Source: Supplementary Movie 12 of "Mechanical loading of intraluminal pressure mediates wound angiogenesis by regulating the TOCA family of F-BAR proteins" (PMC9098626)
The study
The authors injure blood vessels in living, anaesthetised zebrafish, film the repair, and ask how blood flow and the pressure it puts on the vessel lumen (intraluminal pressure) affect the two cut ends, one upstream and one downstream relative to blood flow.

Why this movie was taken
A skin capillary of an adult zebrafish was severed, and the vessel supplying its upstream part was also cut at a more upstream site, to relieve intraluminal pressure in the upstream injured vessel. Single grayscale panel of confocal z-projections; the signal is probably EGFP in endothelial cells (kdrl:EGFP). The methods give imaging about every 6 or 12 h; the file has about 5 distinct images, each held for several frames. No clock is visible in the frames supplied. The yellow bar is probably 50 µm, as in the matching figure. Nothing in these frames labels which cut end is upstream, and other bright or dark structures are not identified.

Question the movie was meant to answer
What do the upstream and downstream cut ends each do over time when pressure in the upstream vessel has been relieved?

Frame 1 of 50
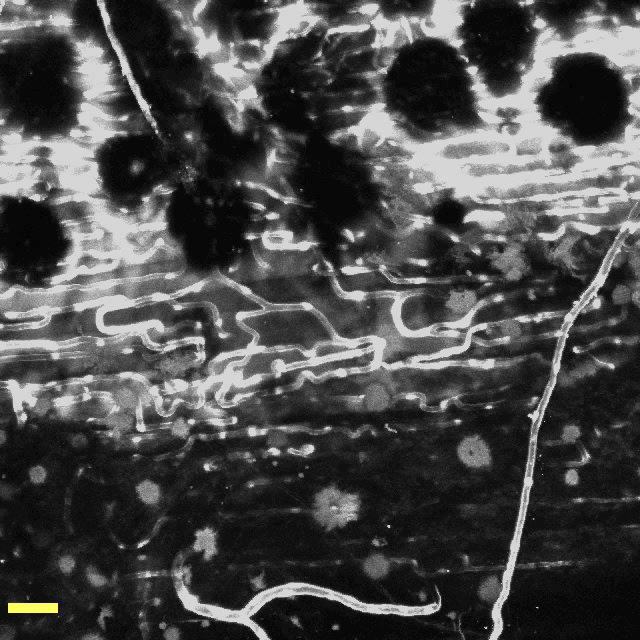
Endothelial cells in adult zebrafish skin form thin tubes that carry blood from arterial supply to venous drainage. The signal, probably kdrl:EGFP, outlines their walls: the long vessel running uninterrupted along one side has two bright edges around a dimmer core, as expected of an open lumen. The denser, winding mesh with many segments running in parallel is probably a deeper bed, perhaps in muscle. The large dark patches may be pigment cells that block light, so a vessel beneath them could be hidden.

Cutting a capillary normally leaves two unequal stumps. The upstream one stays connected to its supply and becomes a pressurised dead end, while the downstream one is largely unloaded. Here the feeding vessel was cut as well, so the experiment asks whether the upstream endothelium behaves differently once its wall is no longer under that load.

The vessel now appears interrupted. One bright segment fades out beside the dark patches, and a branched segment far across the tissue has a dim, curved end, with no comparable tube visible between them. These are probably cut ends, but the branched segment's other arm also tapers to a fine tip, so the pairing is uncertain, as is which end is upstream. One image cannot show whether either is growing.

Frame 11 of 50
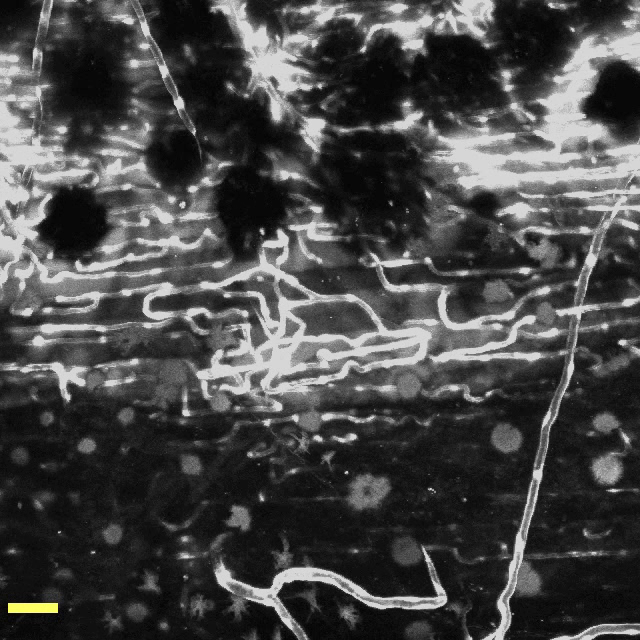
Endothelial cells at two vessel ends have now begun regrowth. The branched segment's fine-tipped arm changed most: its short wisp is now a tapering extension about 50 µm long, roughly 35 µm longer than before. It is more than a filament, because for much of its length two bright walls flank a dim core, and only the last part closes to a solid point. The segment beside the dark patches, which had faded into speckled signal, now ends in a narrow filament of about 25 µm beyond a wall with a clearer lumen. The advance of its wider part is within the uncertainty of the tissue's shift.

In other sprouting vessels, a leading cell migrates on actin-driven protrusions and the lumen follows. Here the hollow part already lies close behind the arm's tip, so tube and tip probably advance together. The branched segment's curved end has not advanced: its bright part is about 25 µm shorter and the dim stretch beyond it is now separated from it, through retraction, loss of damaged cells or a change in depth.

The fine-tipped arm is therefore a stronger candidate for a repairing end than I first allowed. If one growing end is upstream, this would fit pressure relief permitting elongation, but neither is identified. The deeper mesh shows extra segments, which could be growth or a different imaging depth.

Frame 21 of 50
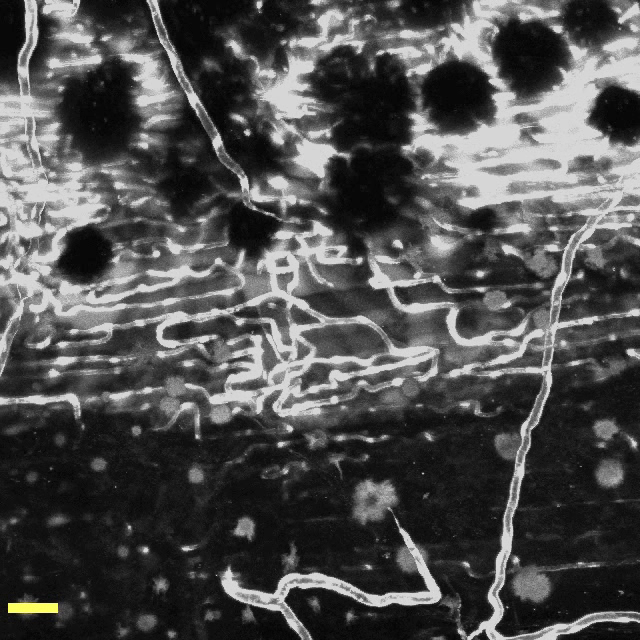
Endothelial cells are now elongating at both vessel ends, so regrowth is two-sided over this interval. The segment beside the dark patches advanced most, by roughly 50–70 µm after allowing for tissue shift. Two bright walls around a dim core now reach ground that held only a filament or nothing, and a new thin tip runs ahead. The branched segment's fine arm lengthened by about 40 µm and broadened behind its tip. Part of the first gain could be unmasking, as the nearby dark patches also changed.

Leading cells are probably migrating while cells behind them follow and form the tube; neither cell identity nor division is visible. The two tips point broadly toward each other but remain about 300 µm apart, making them the likeliest repairing pair.

The blunt curved end has not advanced, so my early pairing with it looks wrong. If this pair is correct, the upstream end is elongating too, as expected if pressure had restrained it, though no pressurised control is shown.

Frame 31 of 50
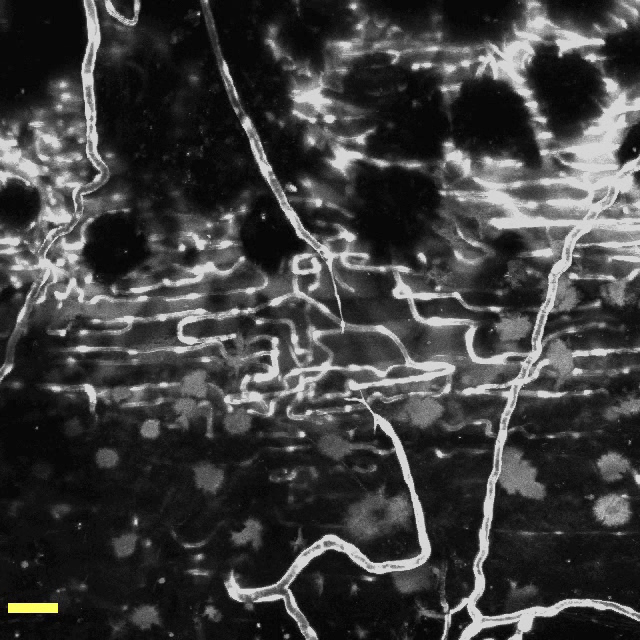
Endothelial cells at both ends of the likely pair are now extending faster, and the gap has shrunk from about 300 µm to roughly 65 µm. Allowing for tissue shift, the vessel from beside the dark patches advanced its wider part by about 70 µm and its thread-like tip by over 100 µm, passing over the deeper mesh. The branched segment's arm gained about 75 µm, and a thick strand now fills ground that held only a thin spike or nothing.

Tip cells are probably pulling forward while trailing cells supply the wall. Small side filaments near the branched segment's tip suggest it is probing its surroundings, possibly for its partner, though guidance cannot be seen. Its leading stretch lacks a clear dim core, so a lumen there is unproven.

This convergence strengthens the pairing, and the blunt curved end still has not advanced. If the pair is right, the upstream end is elongating too, consistent with pressure relief permitting its growth. The tips have not visibly joined.

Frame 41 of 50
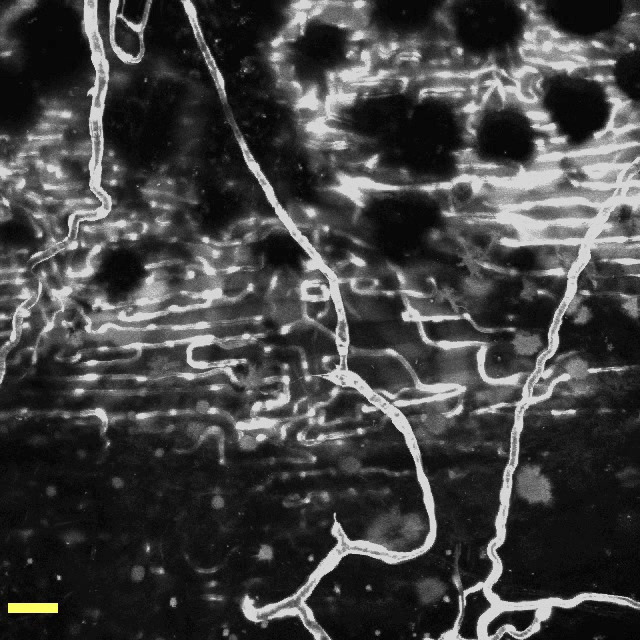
Endothelial cells from the two cut ends have now apparently met and are rebuilding one vessel across the wound. The roughly 60 µm gap is gone: a narrow neck links the two ends, although a projection cannot prove fusion rather than overlap.

After allowing for tissue shift, the wider part of each end advanced by about 60–80 µm. The vessel from beside the dark patches is now a broad tube where it was only a thread, probably as trailing cells moved up and widened it. Dim patches in the branched segment's leading stretch suggest a lumen is forming where I could not see one before. The neck itself has two bright walls around a dimmer core for about 10 µm, as expected if the lumen is already opening there. Solid bright signal caps the core on both sides, so a continuous channel and flow remain unproven.

A fine process still points past the junction, probably a tip-cell protrusion not yet withdrawn. The branched segment also has a new side sprout of about 30 µm, at a bend in its older arm on the side facing the wound; its blunt end neither grew nor shortened further.

If this is the severed pair, both the upstream and downstream ends contributed, consistent with pressure relief permitting upstream elongation.

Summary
Skin capillaries are endothelial tubes. A normal cut leaves an upstream stump loaded by blood pressure and a largely unloaded downstream stump; here the upstream stump's supply was cut too. No clock is shown, but imaging every 6 or 12 h would put the five images across about 24–48 h.

At the start (frame 1), the likely ends lay about 520 µm apart. By frame 11, one arm of the branched segment had extended a tapering, partly hollow tip, while the end beside the dark patches had a thin filament; the gap was about 445 µm. By frame 21 both were elongating, with thin tips ahead of wider vessel, and the gap was about 305 µm. It shrank to about 60 µm by frame 31, so closure started slowly and sped up. By frame 41 a narrow neck apparently joined them, with a short dim core inside it, and much of the former thread had become a broad tube.

Leading cells probably migrated while followers built the wall, as in other sprouting vessels. Proliferation, flow and a continuous lumen were not shown.

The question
Partly answered. Both ends of the likely severed vessel elongated (frames 11–31) and apparently met by frame 41, each supplying roughly 200 µm. One must be upstream if this pairing is right, so the upstream end elongated after its pressure was relieved, as the downstream end did. In the study's Supplementary Movie 3, a single cut capillary of similar gap with no relief cut described, the downstream end had grown about 350 µm and the other about 80 µm just before they met, so the upstream share was about a fifth. Here whichever end is upstream supplied about 40% or more. This fits the idea that pressure normally restrains upstream repair.

The movie cannot say which end is which, so their rates cannot be assigned. The comparison is one fish against another, at different sites, and there is no pressure measurement or flow signal, so pressure relief is not shown by itself to have caused the elongation. Fusion rather than overlap is likely but unproven.

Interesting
1. The branched segment's established arm seems to be drawn toward the wound. From frame 1 to 41 its corner moved about 40 µm toward the gap relative to the fork, and its sideways span fell from about 190 to 130 µm. The length from fork to corner also fell, from about 200 to 165 µm, mostly by frame 21. Cells may migrate as a connected train or pull under tension. Moderately sure; the corner may not be the same cells. Test by tracking labelled nuclei and laser-cutting behind the tip.

2. The same segment's blunt end never advanced and lost about 25–30 µm, mostly by frame 11, yet a side sprout appeared at a bend by frame 41. Local flow or guidance cues may decide where sprouts form, or the blunt arm may be damaged or still loaded by pressure. Sure of the difference, unsure of the cause. Test by imaging blood cells and VEGF or Notch reporters.

3. Another vessel, near the opposite side of the tissue from the uninterrupted one, came into view as the tissue shifted and faded into faint strands in frames 11–21. By frame 31 it was nearly continuous and wider, though its course was less clear again in frame 41. It may be a second repair, conceivably of the relief cut, or unmasking. Low confidence; test with deeper stacks and a flow tracer.

